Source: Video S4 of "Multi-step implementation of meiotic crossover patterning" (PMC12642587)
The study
The authors use super-resolution microscopy of fixed germlines and real-time confocal imaging of living worms to ask when and how some meiotic double-strand break sites are chosen to become crossovers.

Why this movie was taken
It gives a close view of single nuclei from a live germline recording. Immobilised adult worms (18-24 h post-L4, 20°C, spinning-disk confocal) express endogenously tagged MSH-5::HaloTag (MutSγ subunit, labelled with far-red JF639) and COSA-1::mNeonGreen (crossover-site marker), with gur-3 and lite-1 mutations that reduce the response to blue light. Each panel is a 3D render of one nucleus in a box with a 2 µm grid; the box colour (blue or teal) appears to identify the nucleus. The corresponding figure legend describes mid-pachytene nuclei. Signals are grey and magenta; the text does not say which is which protein. Shaded areas are spot fits from spotMAX software; frames with worm movement during acquisition have no fits. The printed clock runs from 1 to 25 min, 25 frames, about 1 min per frame.

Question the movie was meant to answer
How do MSH-5 and COSA-1 foci within one nucleus behave from minute to minute, and how do the two signals relate to each other?

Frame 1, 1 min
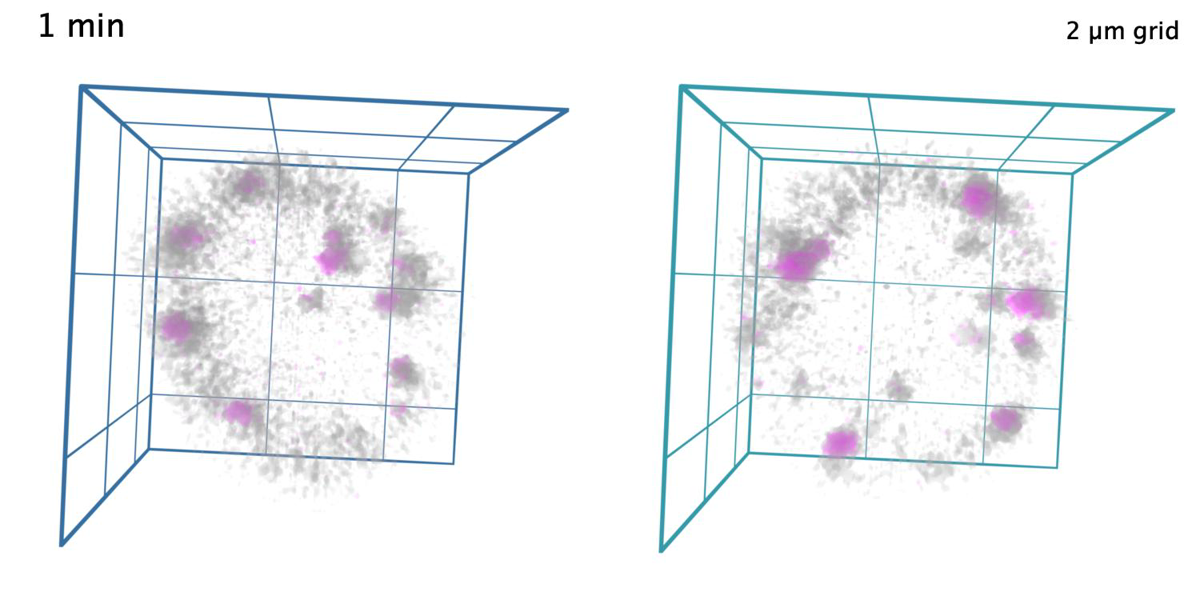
Each box holds one mid-pachytene germline nucleus, in which homologous chromosomes are normally paired along the synaptonemal complex while double-strand breaks are repaired. MutSγ (MSH-4/MSH-5) is thought to stabilise joint DNA intermediates. In other work, MSH-5 first marks many sites and is pared down to six; COSA-1 is already faintly present at many early sites, then is lost from most and concentrates at one site on each of the six chromosome pairs in late pachytene (PMC9173770). The experiment asks whether candidate sites persist, exchange protein or lose it minute by minute.

Both nuclei already carry several bright recombination foci, with roughly six to ten patches of the more compact marker each, so some sites have already accumulated it. Most foci lie around the nuclear rim, where pachytene chromosomes surround a large nucleolus, which probably explains the sparse centre. The broader marker also forms a diffuse peripheral haze, probably unbound or weakly chromatin-associated protein. Nearly every strong compact focus overlaps or abuts a cluster of the broader marker, but some broader-marker clusters in the teal-boxed nucleus have little partner. That asymmetry would suit MSH-5 as the broader marker and COSA-1 as the compact one. The study's wider germline recording supports this: its compact signal builds up at about six bright sites in the later nuclei, while the broader one fills nuclei with a haze. The panels are not labelled, so it remains a guess. Small offsets could come from chromosome motion between exposures, and one frame cannot show which sites will last.

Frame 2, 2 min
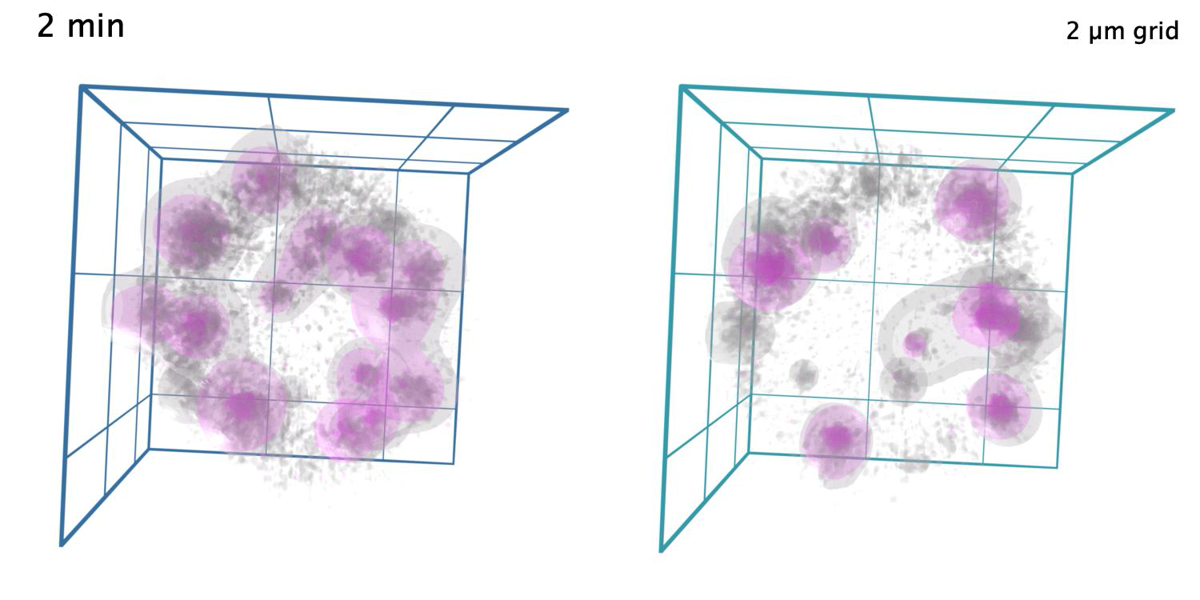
Both nuclei keep their strongest recombination sites through this minute, so these sites hold enough protein to outlast one sampling interval while their chromosomes shift slightly. In the teal-boxed nucleus the main compact foci persist, and the two on its left move from nearly touching to roughly 1 µm apart, probably through chromosome movement. Several broader-marker clusters there still lack a compact partner, which strengthens the guess that the broader marker is MSH-5 and that it occupies sites without COSA-1.

The blue-boxed nucleus now shows about a dozen compact foci, including a group at its lower right where only two weaker ones were visible. If the compact marker is COSA-1, this exceeds one site per chromosome pair, and some sites may be provisional. New recruitment is possible, but the unfitted first frame was probably disturbed by worm movement, which could have hidden weak foci. The large shaded envelopes are spot fits, not protein spreading.

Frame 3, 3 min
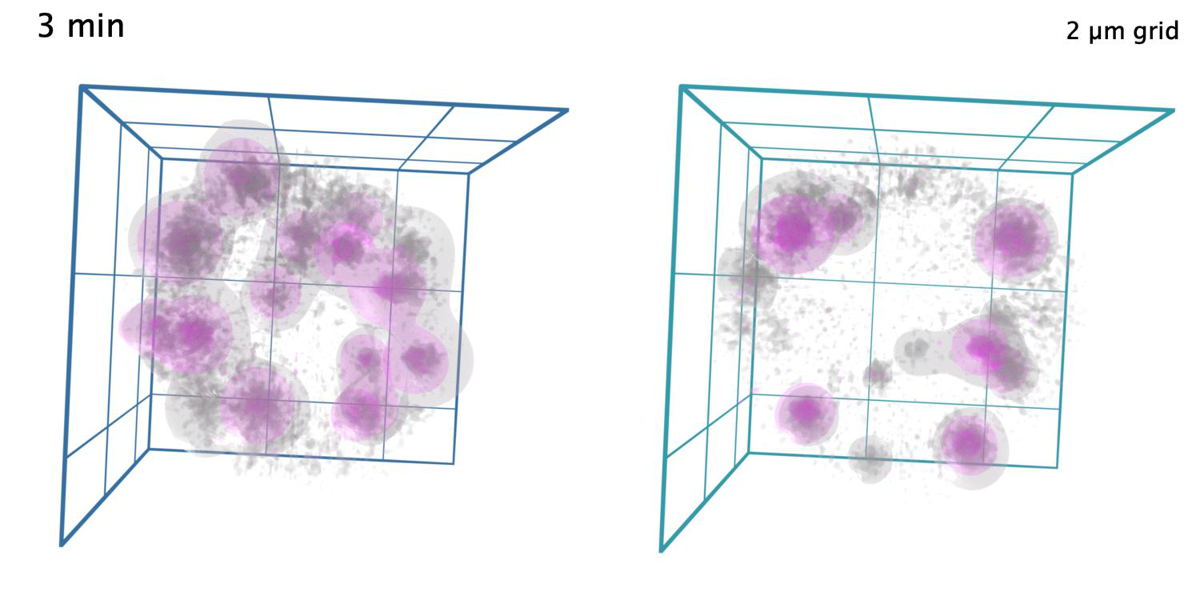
The teal-boxed nucleus turns its recombination sites together, while most keep their protein. Its outer foci shift clockwise by roughly 0.5-0.8 µm and largely keep their spacing, as expected if the chromosomes move as a linked set or the whole nucleus turns. The blue-boxed foci make a smaller, roughly opposite shift, so a simple rotation of the worm is less likely if both boxes share one orientation. In other work, dynein acting through SUN-1/ZYG-12 drives chromosome movement in early prophase, and it normally abates once chromosomes are synapsed (PMC10337908), although attached chromosome ends still move slowly in pachytene (PMC6823321). It could contribute here, but this movie does not report it.

Occupancy changes most at a weak site. The small interior focus in the teal-boxed nucleus loses nearly all its compact signal, but a broader-marker spot remains in about the same place, allowing for the rotation. If the compact marker is COSA-1, it has probably dissociated from a site that retains MSH-5. A weak focus dropping below detection, or a mismatch between neighbouring sites, remains possible. Strong sites persist, so stability seems to increase with the amount of protein bound.

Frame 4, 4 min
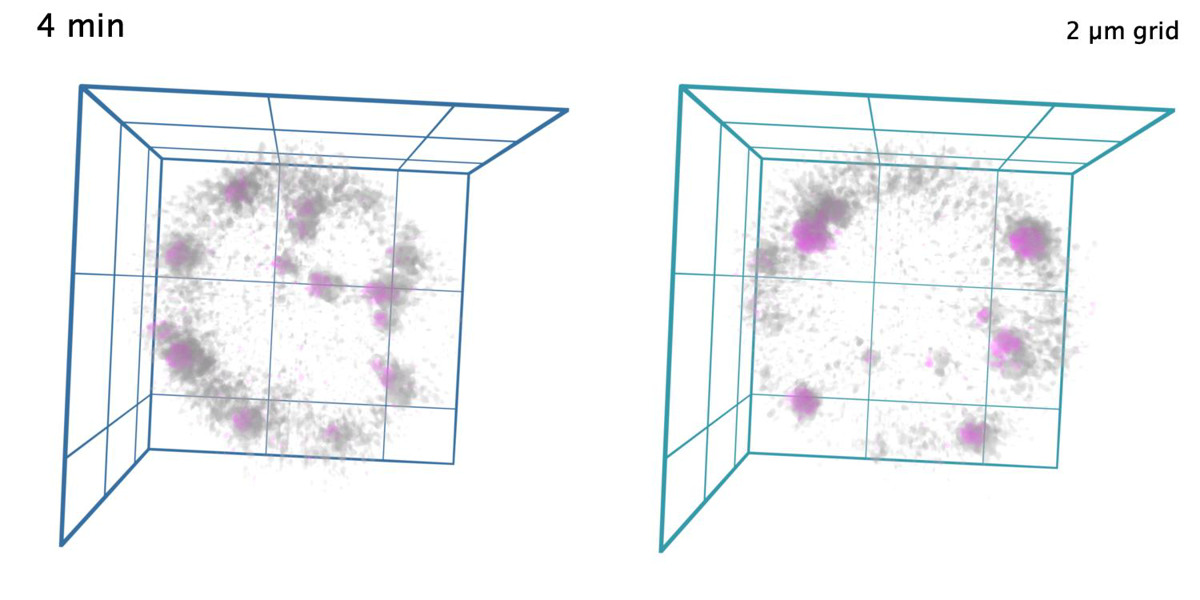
Most recombination sites survive this minute, but the worm probably moved during acquisition, since this frame has no fits, so small changes are unreliable. In the blue-boxed nucleus the outer-left foci shift together by roughly 0.3-0.4 µm, as expected if the whole nucleus is displaced. Nearly every compact focus there now lies on the same side of its broader-marker partner. That shared offset probably reflects movement between exposures, not the two proteins separating. The compact foci also look weaker, but so many dimming at once is more likely to be motion than coordinated COSA-1 loss. Matches among the central and lower-right sites are uncertain.

The teal-boxed nucleus keeps its five strongest compact sites, but the inner upper-left site, fitted for both markers at 2 and 3 min, now holds only a trace of compact signal on a dense broader-marker cluster. COSA-1 may have left it, if my marker guess holds, or motion may have blurred it. Faint compact signal appears beside both interior broader-marker clusters, including the one that seemed to have lost it, so the dissociation I suggested at 3 min may have been a brief detection dip, or protein leaving and rebinding. A small compact focus also appears above the right-hand site, which needs confirmation in later frames.

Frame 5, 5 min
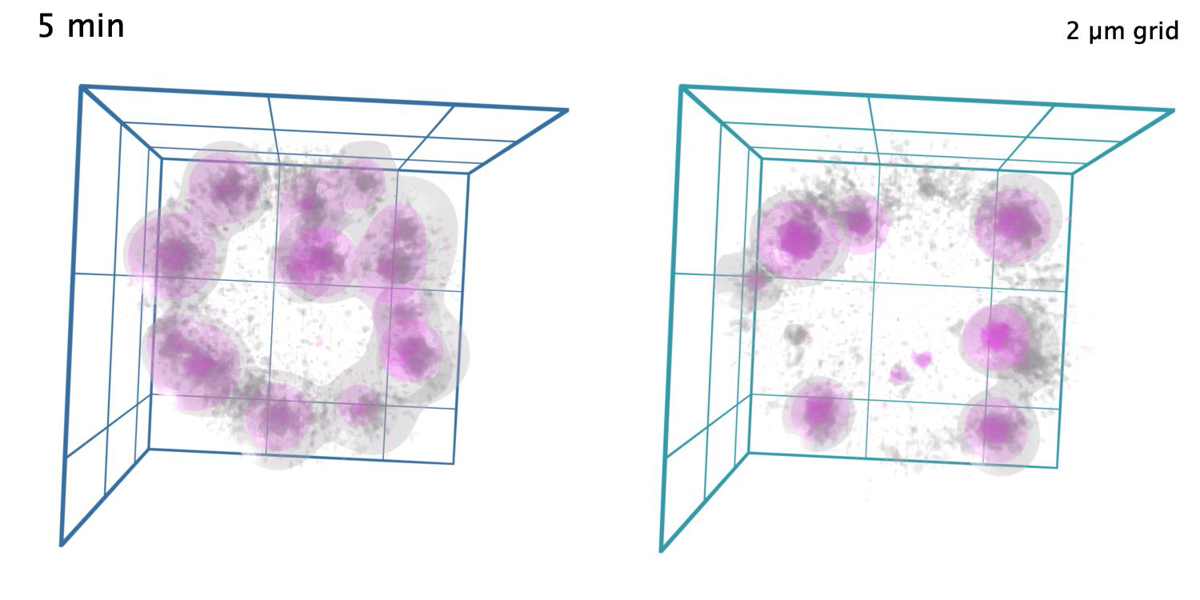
The recombination sites in the blue-boxed nucleus regain close overlap between the two markers, and their compact signal brightens together. This supports movement, not protein exchange, as the cause of the shared offset and dimming at 4 min. The sites also shift counterclockwise by roughly 0.3-0.5 µm around the rim. The two interior foci now sit nearly side by side, so chromosomes probably also move relative to one another.

The teal-boxed nucleus turns the same way, partly reversing its earlier rotation. Worm or tissue movement could therefore contribute. Its inner upper-left site, which held only a trace of compact signal at 4 min, again carries a distinct compact focus as it did at 2 and 3 min, so the loss was brief. If my guess about the markers is right, COSA-1 may have returned to a site that kept MSH-5, but the disturbed frame at 4 min could equally have hidden it.

Two small interior compact foci remain, at least one with little broader-marker signal, so the pairing is less strict than I suggested. The small focus above the right-hand site is not confirmed.

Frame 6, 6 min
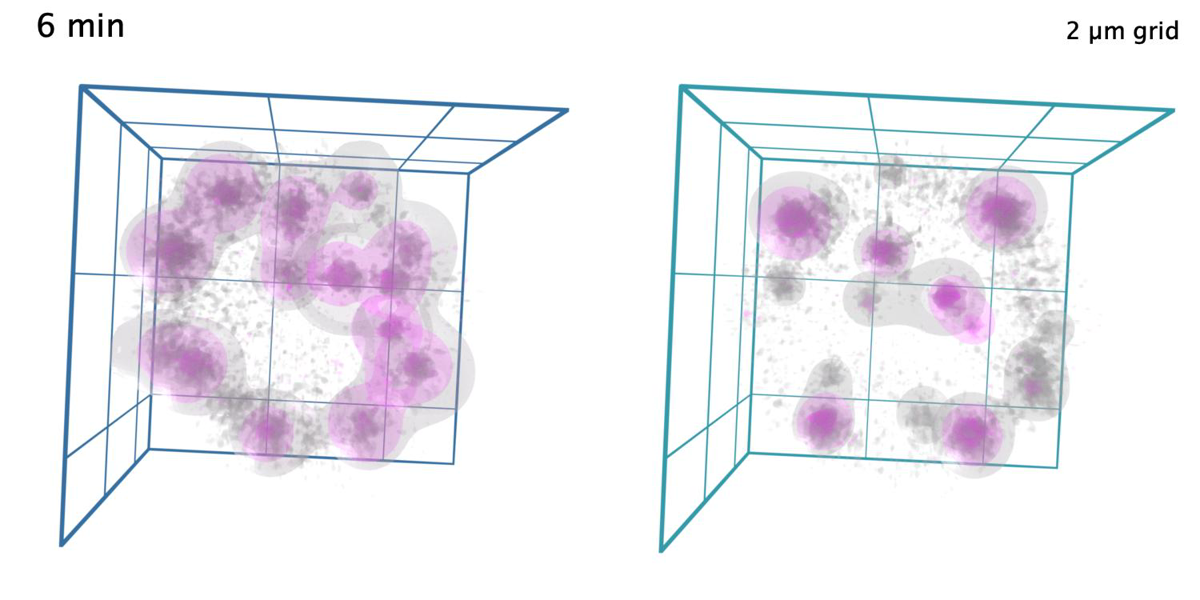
The teal-boxed nucleus appears to roll in depth, not just turn in the plane. Its inner upper-left site and right-hand bright site move about 0.5 and 1 µm toward the interior, but in opposite directions, as expected for sites on its near and far faces. The upper-right and lower-left sites move least, so the roll axis probably runs between them. Forces on the nuclear envelope or tissue movement could drive this.

The roll changes how earlier overlaps read. The right-hand compact focus has probably left behind a broader-marker cluster that only lay behind or in front of it, and that cluster now shows a faint compact spot of its own. The bright focus itself now has a second, smaller compact focus about 0.6 µm away with little broader-marker signal, either newly bound protein or a site the earlier overlap had hidden. The inner upper-left site is now well separated from its neighbour and keeps both markers, so its recovery at 5 min has held. Weak interior foci cannot be matched confidently.

In the blue-boxed nucleus the strong sites persist, and the side-by-side interior pair is now roughly 0.9 µm apart, probably through chromosome movement. The lower-right site gains compact signal, which needs confirmation.

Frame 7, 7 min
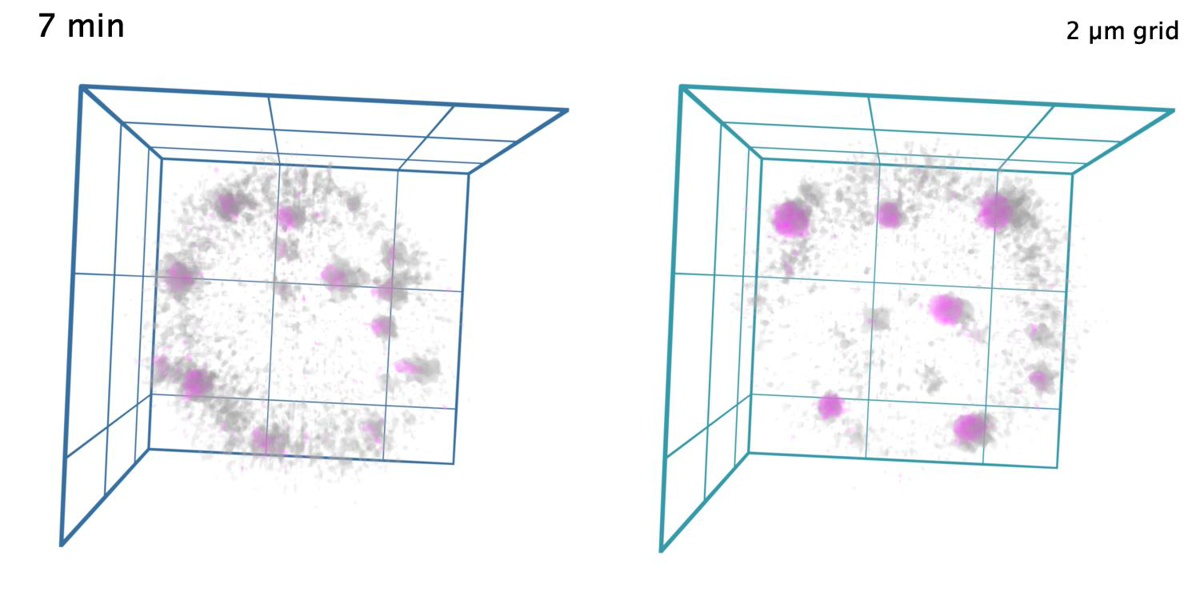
Most strong recombination sites outlast another minute, but the worm probably moved during this unfitted acquisition, so apparent protein losses are suspect. In both nuclei most compact foci lie to the same side of their broader-marker partners, repeating the 4 min pattern; a shared offset across two nuclei fits displacement between exposures better than the two proteins separating.

In the blue-boxed nucleus the left-hand sites shift about 0.4-0.5 µm counterclockwise while most right-hand sites barely move, so a roll, local chromosome movement or distortion during acquisition is likelier than simple drift. Its small upper-right site loses nearly all visible compact signal but keeps the broader marker. If that marker is MSH-5, COSA-1 may have left, although several weak foci dim together. The lower-right gain at 6 min is not sustained.

In the teal-boxed nucleus all six strong compact foci persist, but the small companion beside the bright interior one fades to faint specks. The right-hand broader-marker cluster keeps a small compact core. The upper-left inner site moves about 0.5 µm back toward the rim, so the roll may be partly reversing.

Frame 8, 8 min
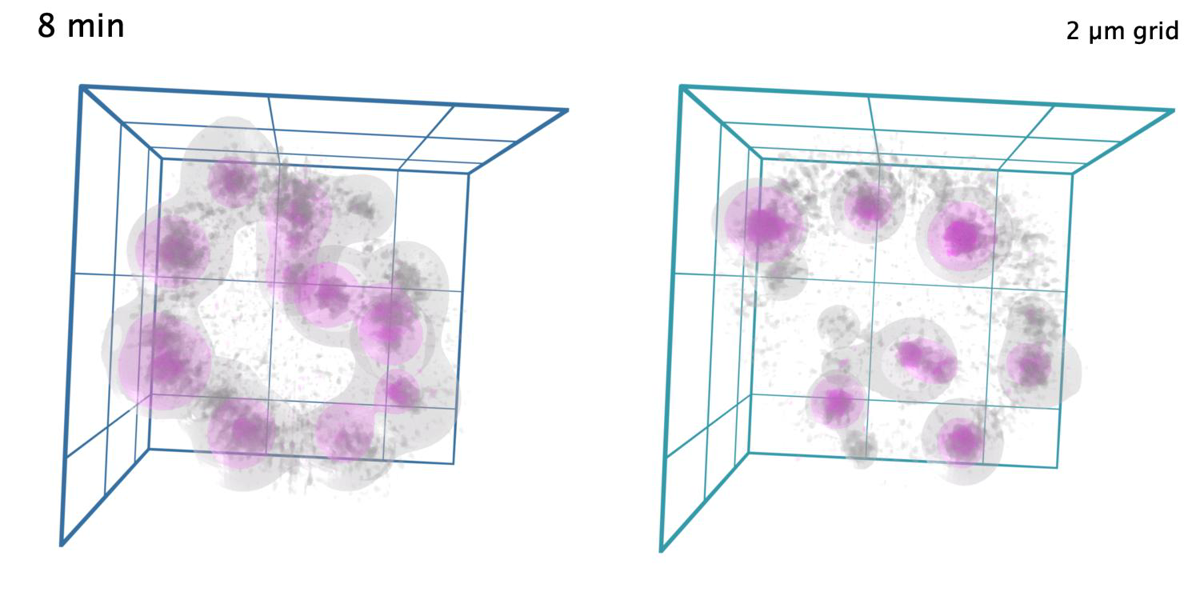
The blue-boxed nucleus reverses its rotation. Its left-hand sites move up and its right-hand sites down by about 0.4-0.5 µm, and its lower sites shift left, so motion back and forth is likelier than steady turning. Compact foci recentre on their broader-marker partners in this fitted frame, again suggesting that the shared offset at 7 min was movement between exposures.

The small upper-right site still lacks compact signal while keeping its broader-marker cluster, which strengthens the case that COSA-1 has left a site retaining MSH-5, if my marker guess is right. A neighbouring right-hand cluster may have lost its faint compact signal too, but crowding makes this match uncertain.

In the teal-boxed nucleus the bright interior site travels about 1 µm further inward, so the simple roll reversal I suggested at 7 min does not hold. Its companion, clear at 6 min and reduced to specks at 7 min, is again a distinct compact focus about 0.5 µm away, now with broader marker; COSA-1 may have left and returned, though the disturbed frame at 7 min could have hidden it. The right-hand cluster is now fitted for both markers, so this nucleus briefly shows at least seven compact-marked sites, more than one per chromosome pair.

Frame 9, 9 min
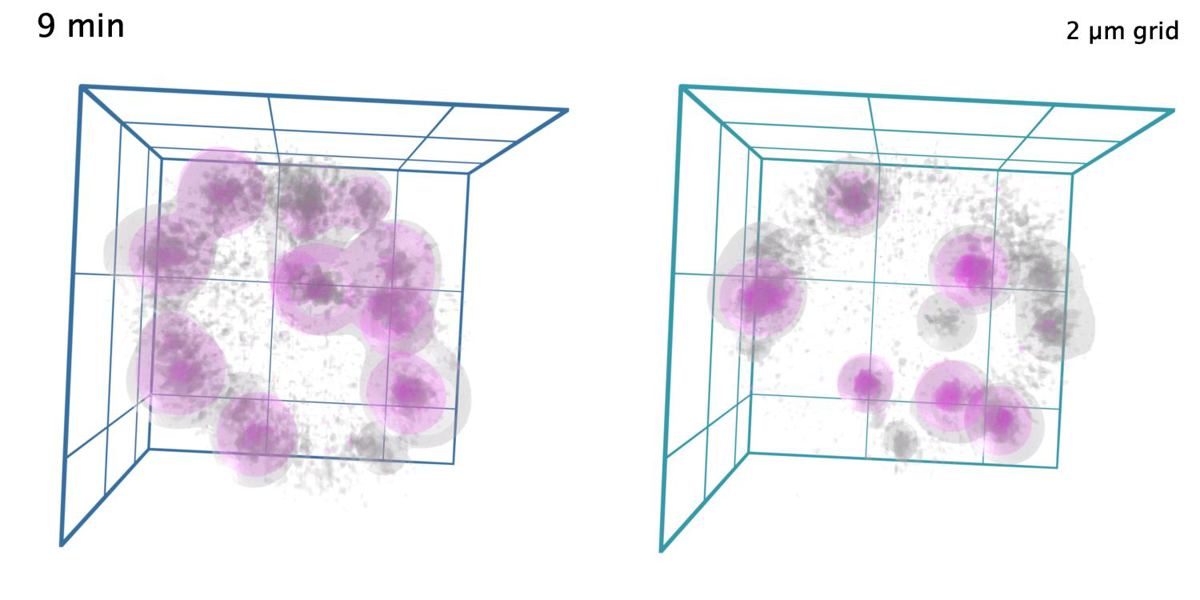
The teal-boxed nucleus turns strongly counterclockwise: its left-hand site drops about 1.2 µm, its lower sites move right and its right-hand pair moves up. The upper-right site and the inner pair move downward instead, so a roll or independent chromosome movement probably adds to the turn. The blue-boxed nucleus turns the same way by a much smaller amount, so tissue movement could contribute.

Weak sites change most. In the teal-boxed nucleus, the right-hand site keeps its broader-marker cluster but loses its compact fit and about half its compact signal while strong foci stay bright, though a change in depth could also dim it. In the blue-boxed nucleus, the lower-right and upper-middle sites lose compact signal, while the upper-right site and its right-hand neighbour regain a little. The departure I favoured at 8 min was therefore not lasting. If my marker guess holds, COSA-1 may come and go at sites retaining MSH-5, but fluctuation near the detection limit remains possible.

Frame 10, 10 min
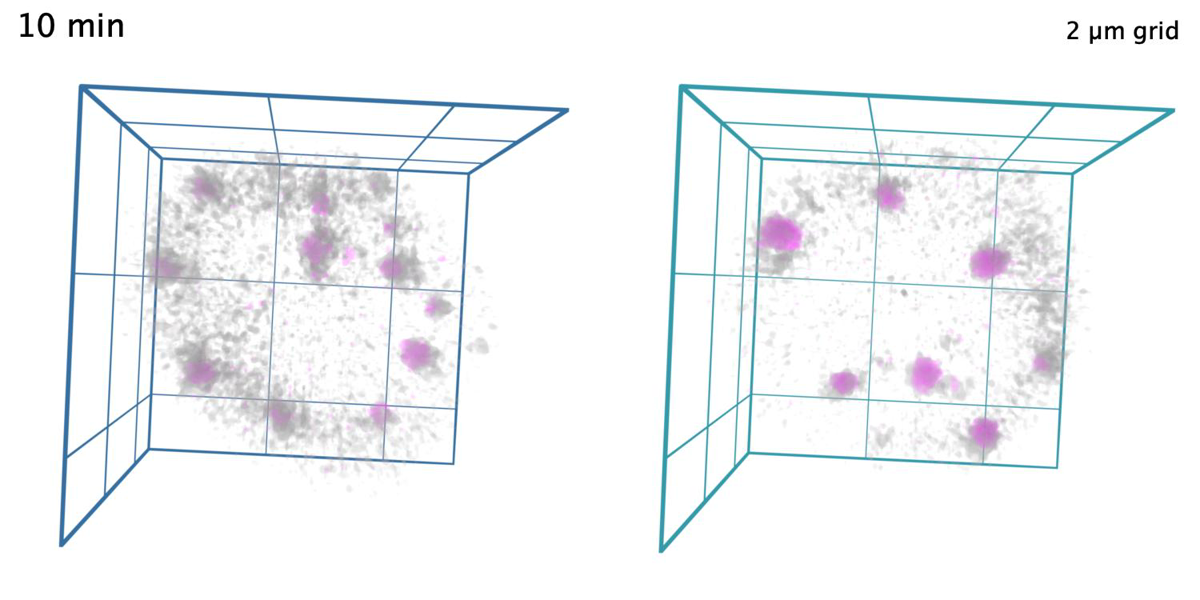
The two nuclei now turn in opposite directions. In the teal-boxed nucleus, the left-hand site moves up about 1 µm, the top site right, the right-hand site down and the lower sites left, undoing much of the turn seen at 9 min. The blue-boxed nucleus continues counterclockwise, its right-hand sites rising about 0.6 µm. If the boxes share an orientation, this weakens my suggestion of shared tissue movement and favours forces acting on each nucleus. In the study's wider germline recording, neighbouring nuclei likewise turn by different amounts and sometimes in opposite senses within a minute. The worm probably also moved during this unfitted acquisition.

Six strong compact sites in the teal-boxed nucleus survive the turn, and its right-hand cluster regains the compact core it had partly lost at 9 min. In the blue-boxed nucleus, the lower-right site regains a distinct compact focus and the upper-middle one becomes clearer, so their losses at 9 min were brief. If the compact marker is COSA-1, it may have rebound at sites retaining MSH-5, though depth or detection changes could do the same. The teal-boxed interior broader-marker cluster disappears from its place, but the rotation and disturbed imaging make loss of MSH-5 uncertain.

